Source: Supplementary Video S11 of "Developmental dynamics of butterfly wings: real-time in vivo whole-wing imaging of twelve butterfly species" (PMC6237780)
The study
The authors take time-lapse photographs of whole wings in living butterfly pupae, aiming to cover development from soon after pupation to eclosion, and compare wing tissue changes and colour appearance across nymphalid, lycaenid and pierid species.

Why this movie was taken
It is the record for Ideopsis similis (Ceylon blue glassy tiger, Danainae), a species with a colour pattern very different from that of the Danaus species also studied. One intact, unoperated pupa is filmed; the dorsal forewing is viewed through the transparent pupal cuticle. Pupae were fixed to a plastic dish with double-sided adhesive tape if necessary. There is no label, dye or genetic marker: these are ordinary colour photographs from a digital single-lens reflex camera with close-up lenses, so colours are natural. Single panel. Recording began about 6 h after pupation, with one photograph per minute; the file contains many repeated frames, so the real time between distinct frames is uncertain. No scale or clock is visible in the frames supplied.

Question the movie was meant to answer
How does the forewing change in appearance during pupal life, and when and where on the wing does colour appear?

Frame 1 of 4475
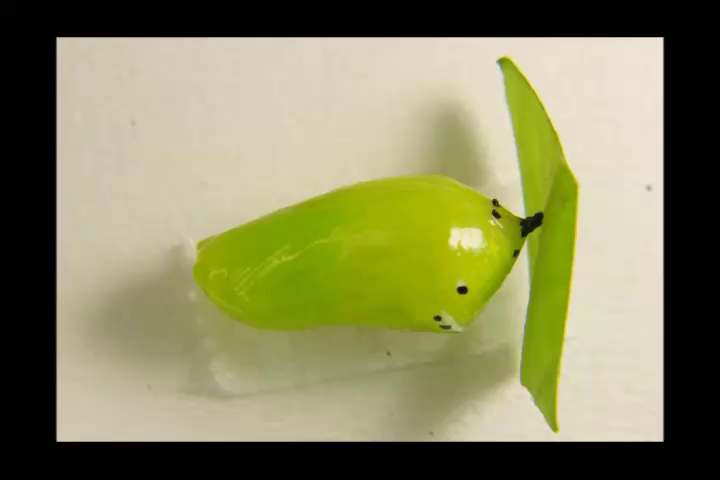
This is a young chrysalis of *Ideopsis similis*, about 6 h after pupation, with its wing still an unpigmented living epithelium. The pupa holds a leaf by its black cremaster at the abdominal tip, so the head lies at the opposite end, and the forewing lies along the flank between them under a transparent cuticle. Each wing is a flattened sac of two epithelial sheets, supplied by tracheae and haemolymph. In other butterflies, precursor cells in these sheets divide to produce scale and socket cells over the first days. Each scale cell then extends a flat, chitinous scale, and pigments fill the scales only late, in a colour-specific order, melanins usually among the last. The movie asks when and where that happens in a wing destined to be dark with pale, glassy blue patches.

For now the wing region is the same translucent green as the abdomen, with no adult pattern. The green probably comes from bile pigments and carotenoids in the haemolymph, epidermis and fat body, as in other green pupae, and would help conceal it against foliage. The cremaster and the sharp abdominal spots are already black, probably melanised cuticle: this is pupal colouring, separate from the adult scale pigment still to come.

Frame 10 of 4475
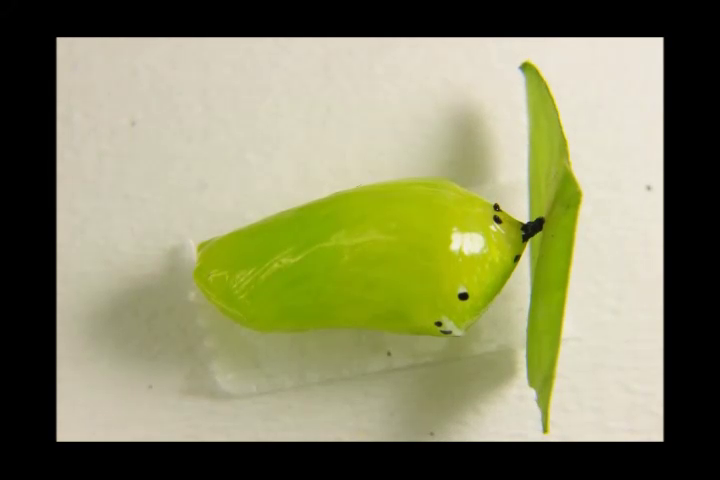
The wing epithelium gives no sign yet of adult colour: the forewing area is still as translucent green as before, with no veins, patches or darkening showing through the cuticle. This fits a wing still in its early cellular phase, when, in other butterflies, the epithelium separates from the pupal cuticle and scale precursors begin to divide, none of which can be resolved here.

What did change is posture. The black abdominal spots and cremaster move slightly together toward the pupa's lower flank while the head end stays almost fixed, so the rear of the body has tilted or rolled a little. Abdominal muscles could do this, since many pupae keep a few flexible abdominal joints. The leaf also turns about the cremaster and looks narrower, so a drying, curling leaf may instead have tugged the pupa passively. The frames cannot separate the two. The slightly less yellow tint extends to the background, so it is lighting or exposure, not a pigment change.

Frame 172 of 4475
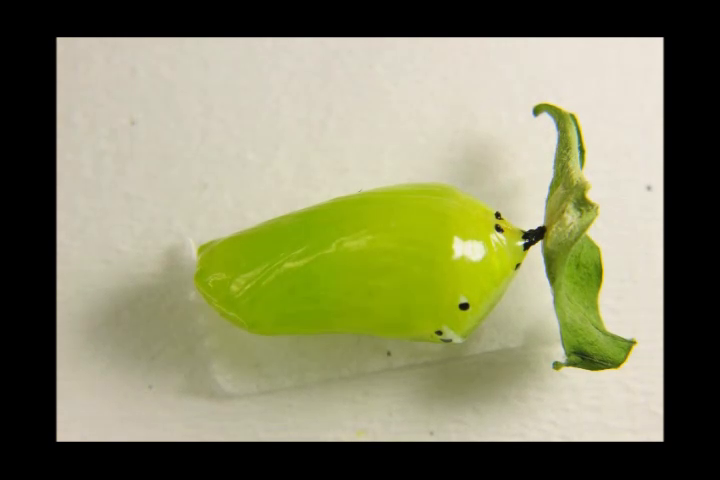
The forewing is still in its unpigmented phase: it stays evenly translucent green, with no pattern or darkening visible through the cuticle. Any scale-precursor division or early scale growth beneath would be invisible at this resolution, so unchanged colour does not mean the epithelium is idle.

The pupa and its leaf now differ sharply in water balance. The detached leaf shrivels, twists and dulls, quickly at first and then hardly at all, as expected when cells lose turgor with no water supply. The pupa keeps its plump, smooth outline. Insect cuticle is generally waterproofed by surface lipids, and a closed pupa, which cannot drink, depends on this to keep enough haemolymph for wing growth and later expansion.

The rear of the pupa makes most of its tilt early in this interval, about twice as much as before, by roughly frame 49, while the head end stays fixed. It then holds still while the leaf keeps twisting. This one-way, decelerating shift looks more like passive settling than repeated muscular wriggling, and leaf pull is at most part of the cause.

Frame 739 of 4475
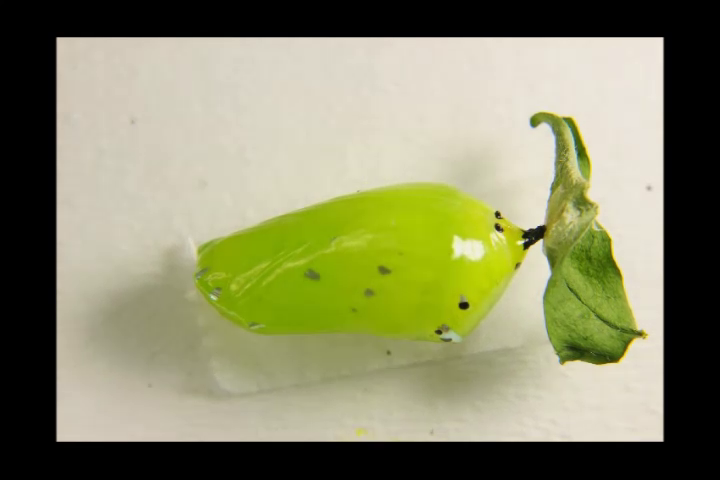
The pupa is probably finishing its own shell rather than colouring the adult wing. Small spots emerge first at the head end, with a bluish tint, and then over the forewing, where several pass through rusty red before settling to grey by about frame 400 and holding steady. Beside the black abdominal spots, a patch that was whitish from the start also greys, and a new one appears through the same rusty stage. Because wing, head and abdomen change together, scale pigment is unlikely, and accumulating melanin alone would not swing from rust to grey. In monarch pupae, gold flecks are enhanced by multilayer reflectors (PMC11106126). Layers being added or thickened here could first remove green from the light returned by the tissue, leaving rust, and then red as well, leaving grey. The benefit is uncertain, perhaps camouflage by reflection.

If these are cuticular mirrors, the wing epithelium was still secreting pupal cuticle at those sites, as in a pansy butterfly whose pupal wing cuticle is thin at 6 h and thick at 12 h (PMC13255644). My early suggestion that it was already separating was probably premature there. The wing otherwise stays green. The leaf partly uncurls early while the abdomen stays still, further weakening leaf pull as a driver of posture.

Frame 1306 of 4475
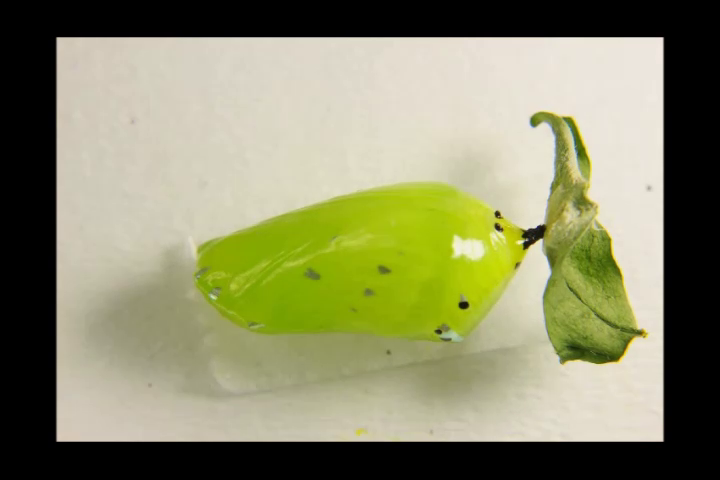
The forewing is still in its long unpigmented phase, and the pupa shows no clear visible change: the wing stays translucent green, with no pale patches, veins or dark scales appearing. In other butterflies scales grow well before they fill with pigment, so the epithelium may be building them now, but these frames cannot show it.

The grey spots on the wing and head, and the patches by the black abdominal spots, keep their size, place and tone. That is what a completed, set structure in the pupal cuticle would do, and it further weakens the idea that they are the start of an adult pattern. It does not tell a multilayer mirror from local melanin, since both would persist.

The pupa also holds its posture and plump outline, so any water loss is too small to see. The detached leaf keeps fading gradually over much of its lower blade, probably through drying and chlorophyll loss, yet barely changes shape.

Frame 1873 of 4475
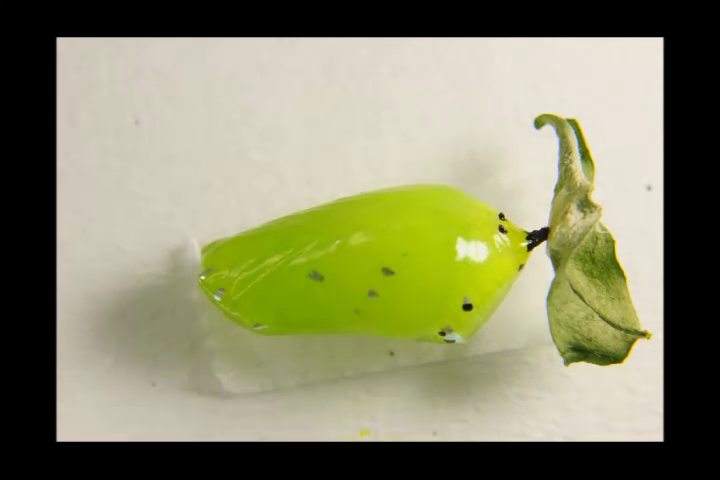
The forewing has still not entered its visible colouring phase, and the pupa shows no clear developmental change over this interval. The wing remains translucent green, without even the whitish, opaque look that many butterfly wings take on as unpigmented scales mature and scatter light. Any scales now forming are therefore probably too immature, or too well masked by the green tissue and haemolymph around them, to alter the wing's appearance.

The grey cuticular spots also persist unchanged. The whole mount, including marks on the background, shifts slightly together, so this is not abdominal movement.

The detached leaf keeps paling gradually across its lower blade, presumably as chlorophyll is lost, while the pupa stays vivid green and plump. That contrast fits a living animal that retains its own pigments and water, whereas the leaf has no supply; the slight brightening of the pupa at the end is within exposure variation.

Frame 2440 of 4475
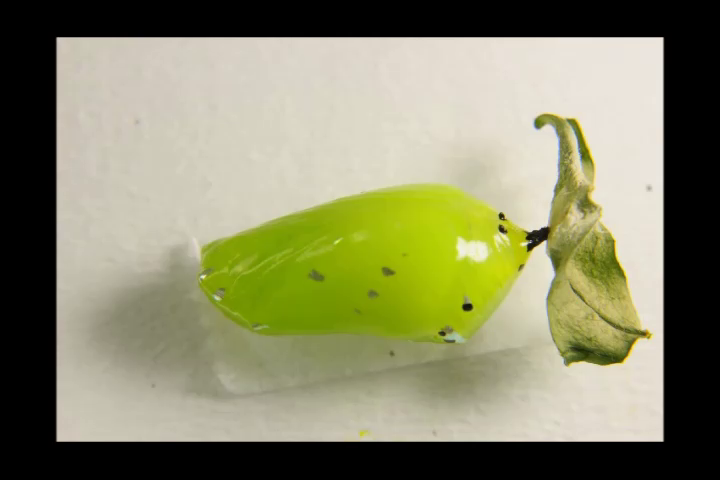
The forewing has still not begun to colour, but its outer part is probably becoming more opaque. No pale patches, dark margin or veins show, past the middle of the recording. Yet the green tissue toward the outer margin brightens gradually by roughly 5%, while the neighbouring abdomen stays constant, so a simple exposure change is unlikely. In a lycaenid filmed through pupal life, wing tissue turns from semitransparent to whitish once its scales have elongated (PMC8320941). A thickening layer of unpigmented scales over green tissue could likewise scatter more light back, although individual scales cannot be resolved here. The dorsal part of the wing does not brighten with it, so that region may lag, or may lie over different tissue. Repeated frames prevent turning position in the file into a fraction of development.

The grey spots on the wing and head stay in place, so the pupal cuticle above the wing appears finished and stable. The abdomen also holds its posture and fullness, giving no sign of wriggling or visible water loss.

The detached leaf keeps paling slowly in its lower blade, with green persisting longest near the fold and margins, probably because chlorophyll loss is uneven.

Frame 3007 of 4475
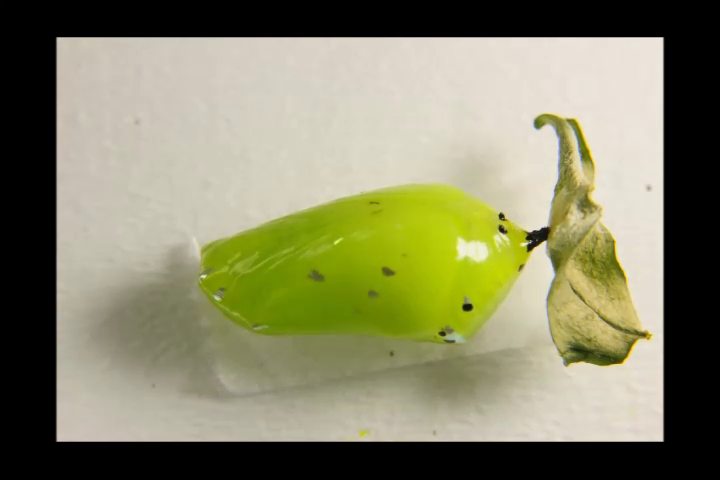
The pupa has probably started making its first visible adult pigment, though not as a wing pattern. Two small dark marks emerge near the flank edge opposite the large abdominal spots, faintly late in the interval, and then sharpen. Unlike the long-settled grey cuticular spots, they are new and strengthening, so dirt or a lighting change is unlikely.

That edge is probably ventral, where the leg and antenna sheaths run beside the forewings. My best guess is that these are tarsal claws, seen through the cuticle: in many other Lepidoptera, hard parts such as claws melanise before the wing scales. A first melanised patch in the forewing cannot be excluded; pigment spreading from the marks would favour wing, whereas persistence as discrete bars would favour claws.

The rest of the forewing stays green, with no pale patches or dark margin. Its outer part keeps its paler look without brightening further, while the dorsal half slowly dulls by about 6%, within the wing outline, and the abdomen does not. The hue hardly shifts, so this probably means less light returning from the green tissue, as scales or deeper tissue become denser, rather than brown pigment.

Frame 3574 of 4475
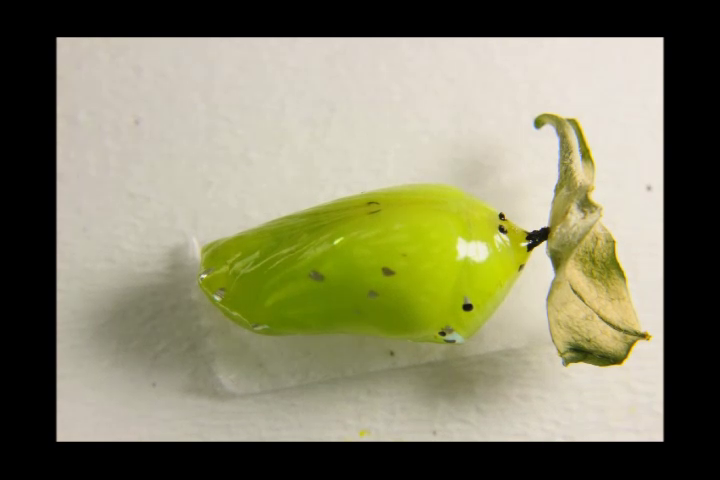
The adult appendages are now hardening and darkening ahead of the wing. The two dark marks stay small and sharpen into curved, discrete bars instead of spreading, which supports tarsal claws over a first wing patch. Late in the interval, thin dark lines appear along the same ventral edge, running from the marks toward the head, with a faint brownish streak continuing toward the abdomen. That layout fits legs, antennae and perhaps the proboscis lying in their sheaths. Their epidermis is probably depositing melanin and cross-linking the new adult cuticle, giving claws and limbs the stiffness needed to climb out and cling at eclosion.

The forewing has no dark pattern yet, but soft pale streaks emerge across it and persist. They dim less than the tissue between them, which dulls by a further 8% or so in the dorsal half while the abdomen stays bright. Fixed glare or dimmer light would not pick out streaks this way, so they are probably the first sign of the adult pattern: future pale patches standing out because the future ground darkens. The ground still hardly changes hue, so I cannot tell a first trace of scale pigment from a denser scale layer that returns less of the green beneath.

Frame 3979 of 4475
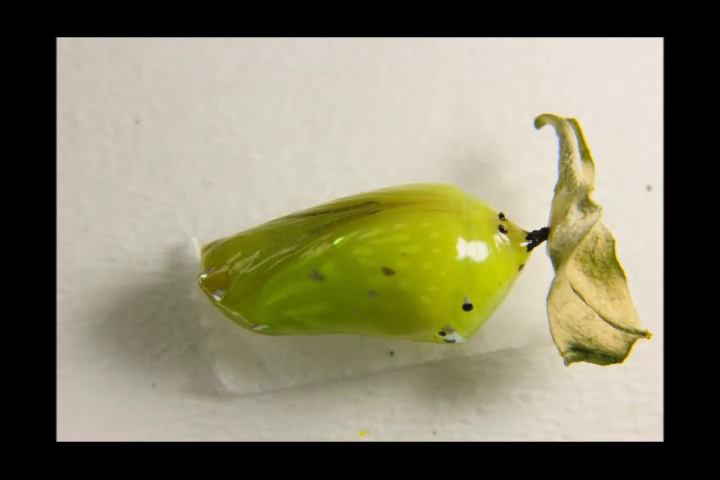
The forewing is now starting to show its adult pattern clearly. Rounded pale spots sharpen in rows near the outer margin, toward the abdomen, and longer pale streaks stand out nearer the wing base while the tissue around them turns olive-brown. They stay put as contrast builds, slowly at first and fastest at the end. Probably the scales of the future dark ground are beginning to deposit melanin or its precursors, while cells of the future glassy patches make little or none. Earlier dulling left the hue green, so this shift toward brown is the first good sign of wing pigment itself.

The appendages remain well ahead: a dark band now fills in along the ventral edge and ends at the claw marks, strengthening their identification as legs with claws. The head end also browns, probably as adult head and thoracic cuticle or scales pigment. The grey cuticular spots stay fixed, confirming that they are separate from this new pattern.

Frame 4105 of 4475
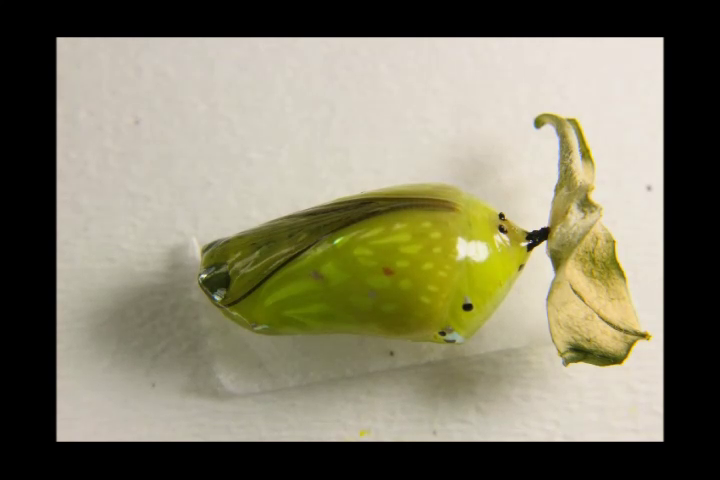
The adult's eyes and appendages are now pigmenting quickly, well ahead of the wing. The brown patch at the head end darkens to nearly black within a sharp, rounded outline, so it is probably a compound eye filling with screening pigment, rather than the general head or thoracic browning I suggested. A thin line then appears from beside it along the forewing's leading edge and steadily blackens. It is probably the antenna, though the costal wing margin could contribute. The leg region also turns grey-black and the dark band extends toward the abdomen, fastest at the end, probably as adult cuticle melanises and hardens.

On the wing, the pale spots sharpen against a browner ground, but no black pattern appears yet. The grey cuticular spots, stable for so long, shift colour, one to rusty red, returning to the tint it had while forming. It gets redder even though the tissue beside it dims slightly, so darker tissue beneath is not enough to explain it. This favours reflective layers over melanin: their spacing may be changing with hydration or digestion of the old cuticle.

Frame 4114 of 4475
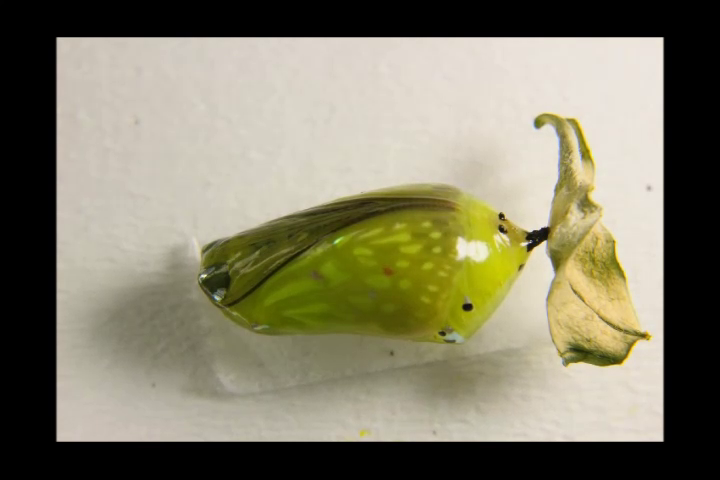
The forewing's future dark ground is darkening a little further, while the appendages change little. Tissue between the pale spots turns from yellow-olive to a deeper olive-brown, most clearly in the outer half of the wing, and the spots there look crisper without growing or moving. The neighbouring abdomen stays bright yellow-green and does not darken with it, so dimmer lighting alone is an unlikely cause. Probably ground scales are gaining early melanin or its precursors while cells in the pale patches hold back, so contrast rises because the ground darkens rather than because the spots gain pigment.

The change is uneven: the wing base stays greener, and its long streaks remain softer-edged than the outer spots. That suggests outer regions are ahead, although tissue depth and cuticle curvature could also blur the base. The eye, legs and antennal line look nearly unchanged over this short interval. The rusty cuticular spot also persists, so its colour shift was not a momentary flicker.

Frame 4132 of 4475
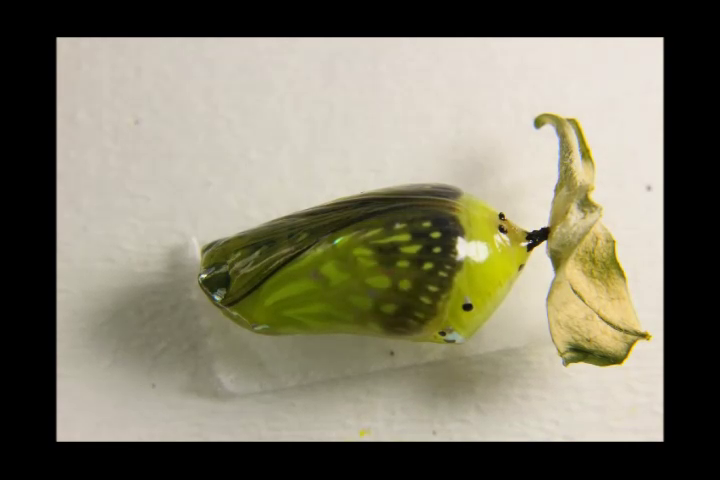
The wing's dark-ground scales are now melanising in earnest, and the black starts at the outer margin. It appears first between the marginal spots near the wing tip, then deepens and moves inward between the larger spots. The rear outer corner browns alongside but lags behind the tip, and the base stays green. Melanin synthesis is probably switching on regionally: ground scale cells supply the precursors and enzymes, while cells in the pale patches withhold them. The spots keep their outlines as black fills in around them, so the pattern was already laid down and is being revealed, not drawn by spreading pigment.

The strip beyond the leg sheaths, probably the opposite forewing's tip, darkens at the same time. That suggests body-wide timing; in other butterflies, falling ecdysteroid levels help time pigmentation.

The rusty spot fades as the wing beneath blackens, as expected if its tint was light returned from pale tissue below through thin layers. Because it had reddened earlier while that tissue barely darkened, the layers themselves are probably changing as well.

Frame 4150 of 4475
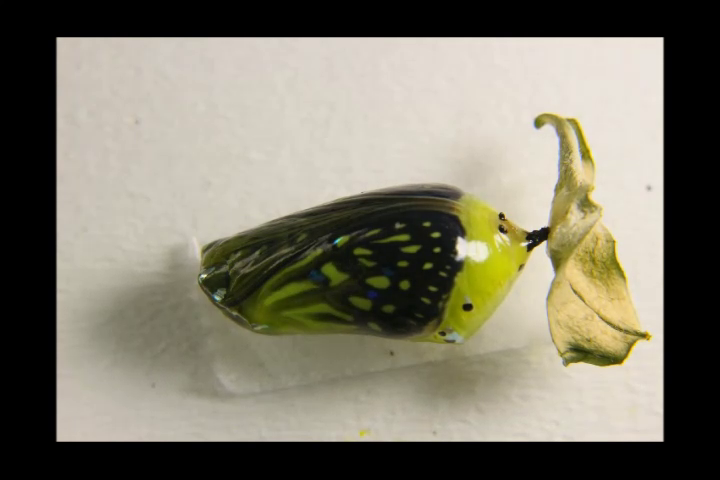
The melanising program has now swept from the outer wing toward the base. The outer half blackens first and fastest, the rear outer corner catches up with the tip, and darkness then fills the far end of the discal cell. Dark wedges last extend between the long streaks, while the base stays green. Ground scales there probably mature later or start melanin synthesis later. The pale patches keep crisp borders against finished black, so neighbouring cells follow different fates and melanin does not visibly leak across. The patches look green rather than glassy blue probably because their sparsely pigmented scales let green tissue and haemolymph show through.

The cuticular spots turn violet, then deep blue, as the wing beneath blackens. This favours thin reflective layers over melanin: a dark backing absorbs transmitted light and leaves the short wavelengths they reflect. The rusty tint was probably the complementary light returning from pale tissue, so the spot I described as fading was in fact changing colour.

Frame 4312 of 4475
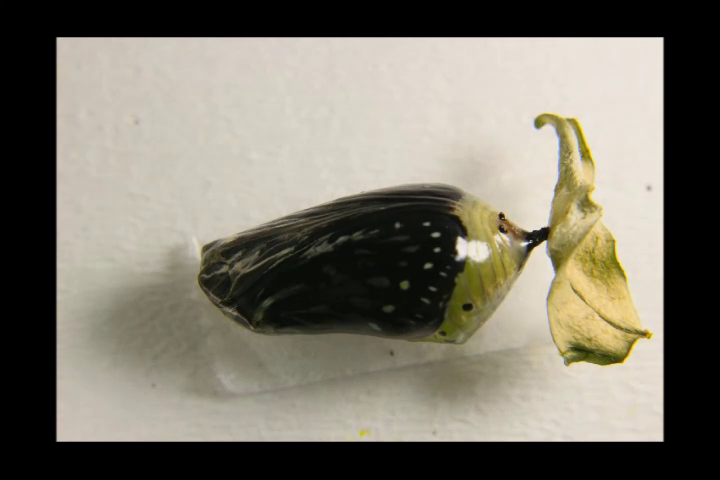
Melanisation reaches the wing base, and then the green drains out of the pale patches. The large inner patches dim in place first and nearly vanish, while the marginal spots shift from green to white. The glassy patches probably stay lightly pigmented but now lie over a darkening hindwing and thorax. The marginal spots stay visible probably because their scales scatter more light; one greenish inner spot may still have pale tissue beneath.

The cuticular mirrors also disappear. Blue spots turn violet, a cyan one follows, and all fade; the silvery patch by the abdominal spots goes last. This blueshift suggests their layers thin as the old cuticle dries or is digested, so a dark backing alone, which I favoured, is not enough.

Late on, the abdomen pales and shows crosswise bands, starting near the cremaster. In other butterflies, moulting fluid is resorbed and air enters beneath the shell shortly before eclosion, which probably explains this.

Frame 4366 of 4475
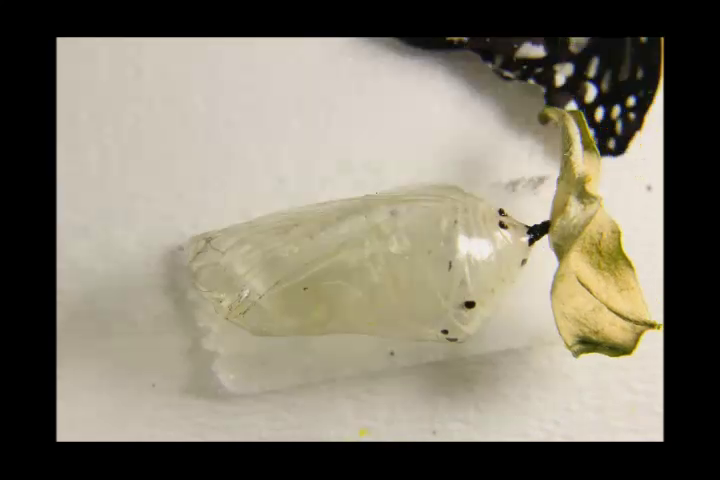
The butterfly has eclosed: it has left its pupal shell, and part of an expanded wing now hangs beside the leaf. Just beforehand, the rear of the pupa swings toward its ventral side by about 4% of its length, carrying cremaster and leaf while the head end hardly moves. The adult inside is probably working its abdomen. As it does so, silvery whiteness spreads across the abdomen, leaving green last beside the wing's rear margin, as expected if air was replacing fluid beneath the shell. The exit itself falls between frames. In other butterflies, swallowed air and body contractions split the cuticle, then haemolymph pressure flattens the folded wings; no new cells are needed.

The visible wing, fore or hind uncertain, carries large whitish patches on black. This supports my reading that the inner forewing patches dimmed over dark tissue rather than filling with melanin.

The empty shell is nearly colourless, so most of the green belonged to the living animal. Its spots and cremaster remain black, confirming melanised pupal cuticle, whereas the wing-case mirrors are gone, as fits layers that dried or were digested. The faint yellow-green left inside may be residual fluid or meconium.

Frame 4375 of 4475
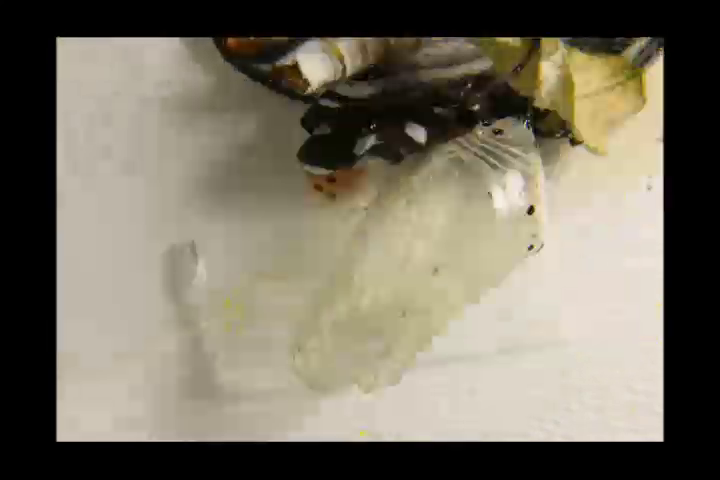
The newly emerged adult is now moving about, and it pulls its empty shell off the support. A black sheet with white patches and rounded lobes lies against the shell; patches like those of the expanded wing make it most likely a crumpled or folded wing rather than head and thorax. A paler part behind it may belong to the body, but it is too cropped and smeared to name.

The shell swings round near its cremaster end, its head end leaving the adhesive strip that had held it, and the leaf is displaced with it. An empty case cannot do this, so the adult is probably gripping both and pulling them as it climbs or shifts its weight, although a hand outside the view cannot be excluded. In other butterflies, a freshly eclosed adult hangs from such supports while its wings dry and its cuticle stiffens, a process promoted by the hormone bursicon. The legs and claws that darkened before the wing would be ready for this task.

A rusty patch with darker specks beneath the wing is probably expelled meconium, though smeared compression blurs it.

